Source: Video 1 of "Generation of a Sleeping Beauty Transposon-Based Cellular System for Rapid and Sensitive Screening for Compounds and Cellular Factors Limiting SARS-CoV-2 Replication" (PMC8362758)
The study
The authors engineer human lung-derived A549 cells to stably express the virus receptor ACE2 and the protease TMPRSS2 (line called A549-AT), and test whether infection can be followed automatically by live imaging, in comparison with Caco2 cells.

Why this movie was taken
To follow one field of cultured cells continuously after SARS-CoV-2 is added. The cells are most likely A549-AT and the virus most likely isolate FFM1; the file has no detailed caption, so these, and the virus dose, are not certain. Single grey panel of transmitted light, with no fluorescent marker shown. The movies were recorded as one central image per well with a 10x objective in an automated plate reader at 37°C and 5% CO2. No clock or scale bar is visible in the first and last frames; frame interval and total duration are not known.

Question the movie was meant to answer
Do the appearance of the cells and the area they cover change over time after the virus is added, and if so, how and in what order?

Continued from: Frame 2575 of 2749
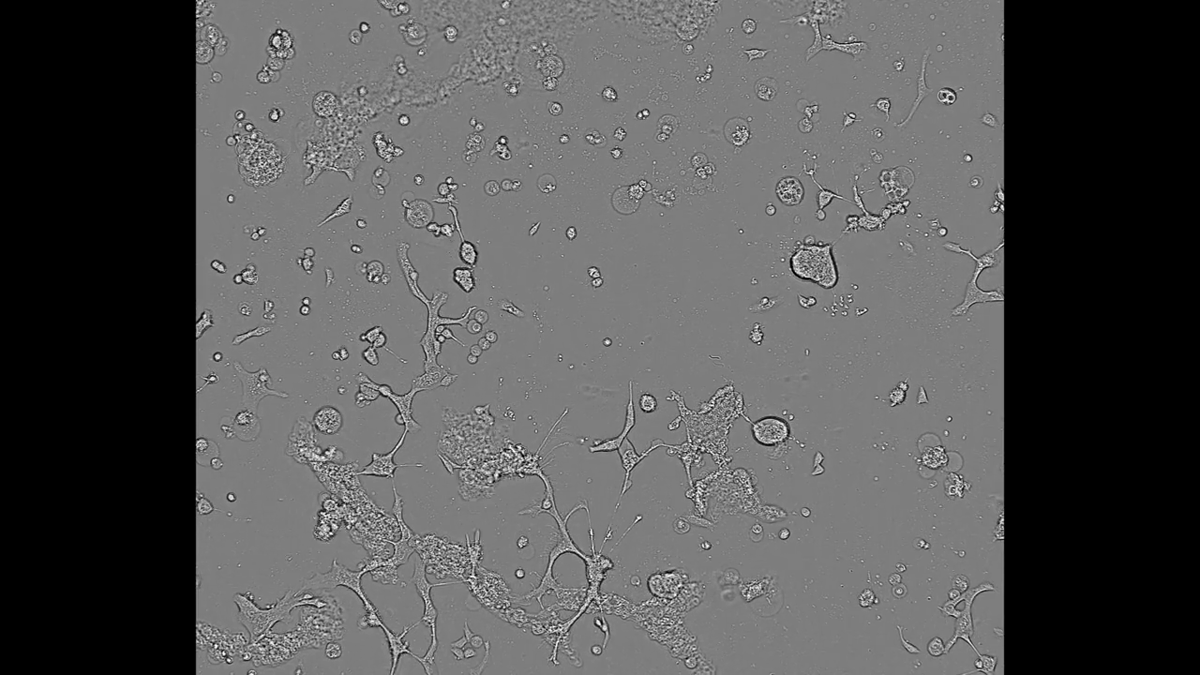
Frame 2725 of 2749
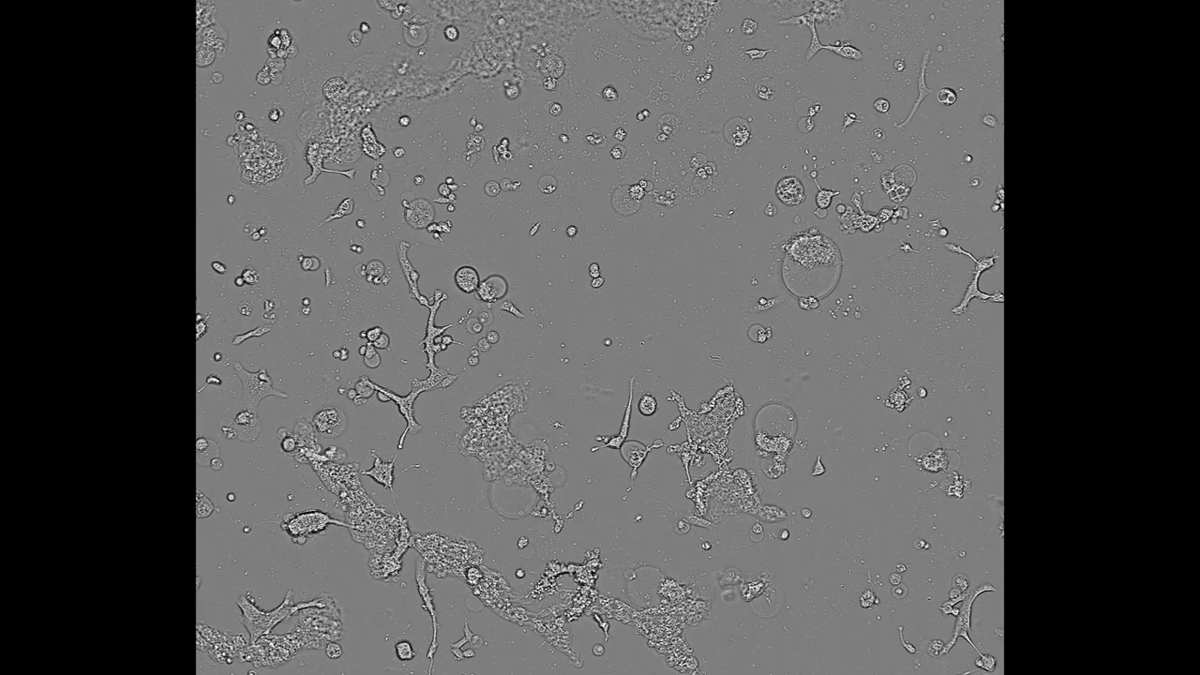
The remaining second-wave syncytia are now passing from contraction to swelling and probable lysis. The large right-hand mass shows the order: it rounds by frame 2625, pushes out smooth blisters by 2650, then pales into one huge balloon with its granular contents packed to one side. The oval body beside the right central remnant balloons at about the same time. Probably the membrane detaches from a failing cortex as water enters. In other work, spike-fused syncytia formed without virus also grew membrane bubbles, then ruptured and leaked lactate dehydrogenase [PMC8384103]. The fading contrast here suggests that cytosolic protein is being diluted or is leaking out. Rim loss, which I read as rupture earlier, may therefore be leakage without bursting.

Retraction precedes swelling at the upper central mass too: it gathers its arm by 2600, then balloons. Its link to the ring below parts after 2700, and the ring breaks into ragged clumps. The branched body left of centre loses its lower tether at the same stage, yet the star-shaped cell it held stays spread. A few isolated cells still hold. Most of the field is now bare, though granular remains still occupy ground.

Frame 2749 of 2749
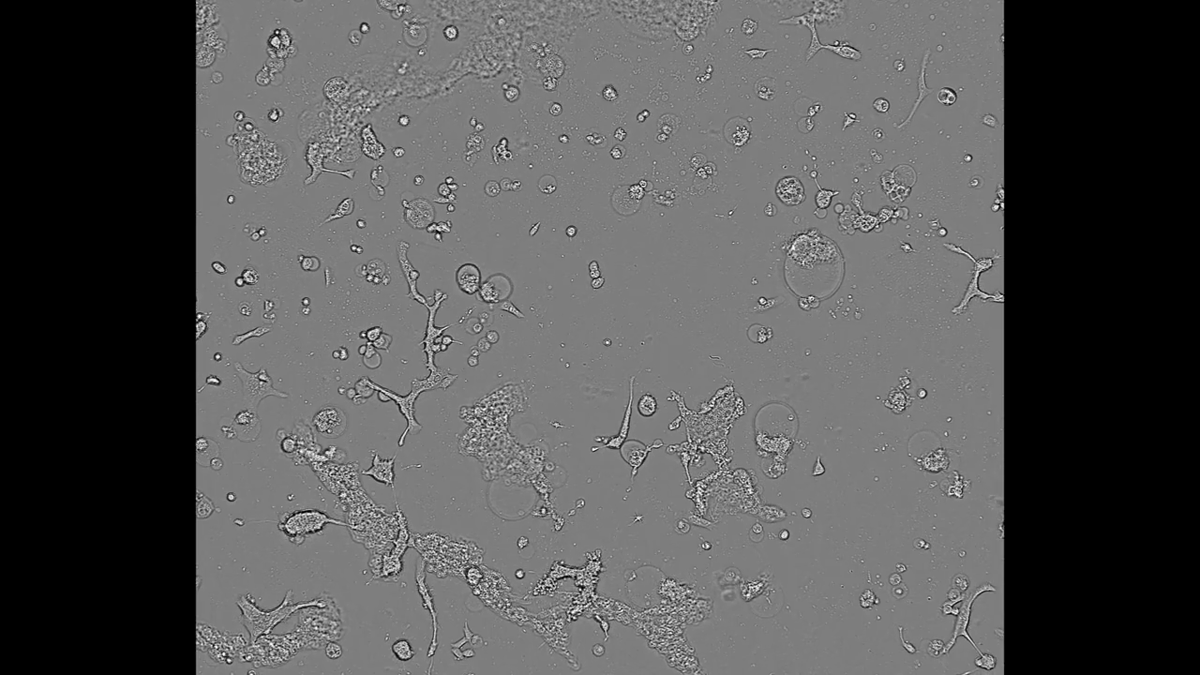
The culture has almost reached an end state: over these last 24 frames no syncytium visibly breaks, and no further large one balloons. The huge right-hand balloon shifts slightly but no longer measurably enlarges, so its swelling has slowed, probably because water entry and leakage are near balance. The tethered body beside the lower-left cord becomes a slightly smoother oval but keeps its thread, so it may still hold some tension. The branched body left of centre and the isolated star-shaped and spindle cells stay spread, but remaining spread does not show whether they are infected, or even alive.

Inert-looking granular remains still occupy ground, so covered area would overstate survival. Overall, borders faded first, then coverage fell through two waves of retraction, with swelling and probable lysis prominent late. Spike-driven fusion explains this order best, but without an uninfected control or viral marker, the cause remains inferred.

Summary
The cells, most likely A549-AT, carry ACE2 and TMPRSS2. From other work, these let spike enter cells and, once it reaches an infected cell's surface, fuse that cell to its neighbours. At frame 1 the sheet is nearly confluent and looks healthy, apart from a few clusters of nuclei without borders. By frame 349 many borders have faded into flat, nucleus-stippled areas, probably syncytia. Between frames 349 and 649 these retract across more than half the field, and by 727 they form a branching network of cords while many separate cells stay spread. The cords then lose anchors, recoil and break into islands (frames 751–1081). Several turn hazy as they lift off the dish, and much of the upper network withdraws to the field's edge by about 1316. The survivors lose borders in turn and form a second, patchier set of syncytia by about frame 1777. These collapse mainly between 2225 and 2575. Late on, many dying bodies swell into pale balloons, probably lysing. At frame 2749 granular remains, balloons and a few spread cells are left. Frame interval is unknown, and the first 50 or so frames hardly change, so I cannot give hours.

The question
Yes: appearance and covered area both change, and appearance changes first. Borders fade by frame 349 without wide gaps. Textured, cell-bearing area is then about 91% of the field at frame 451, 77% at 727, 67% at 1081, 55% at 2125 and 41% at 2575. So the first collapse, though dramatic, removes only part of the cover because unfused cells remain beneath it, and the second wave takes a similar share. Retraction precedes rounding, swelling and probable lysis (2575–2749). A companion movie of the same paper shows the same order starting later, with cords by about its frame 1200; another keeps most of its sheet until about frame 2700, but the conditions of both are unlabelled to me. The movie shows this order clearly, but answers only partly whether the virus causes it: there is no uninfected control, viral marker, known dose or time scale. Area measured this way would also miss early fusion and overstate survival late, because debris and inert-looking granular masses still occupy ground.

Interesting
First, many cells stay separate through the first collapse, then seem to fuse later (727, 1777). They may display less ACE2 or TMPRSS2, or have been infected later. The two waves are clear, the reason is a guess. Sorting cells by receptor level, adding a viral reporter, and giving neutralising antibody or a fusion inhibitor after the first wave would separate these.

Second, syncytia recoil when links part, so they hold tension (685–835), and later whole masses lift and are pulled toward their remaining links (1072–1316). I am confident of tension, less so of its source. Myosin inhibition or laser cutting could separate active contraction from stored elasticity, and show whether contraction speeds coverage loss.

Third, large bodies balloon after retracting, with granular contents packed to one side (2625–2749). This suggests membrane failure and water entry, with moderate confidence. Spike-fused syncytia in another system bubbled and ruptured through caspase-9, caspase-3/7 and gasdermin E [PMC8384103]; whether that happens here is untested. A membrane-impermeant dye, lactate dehydrogenase release, osmotic protection, and caspase, gasdermin or MLKL blockade could identify the death pathway.

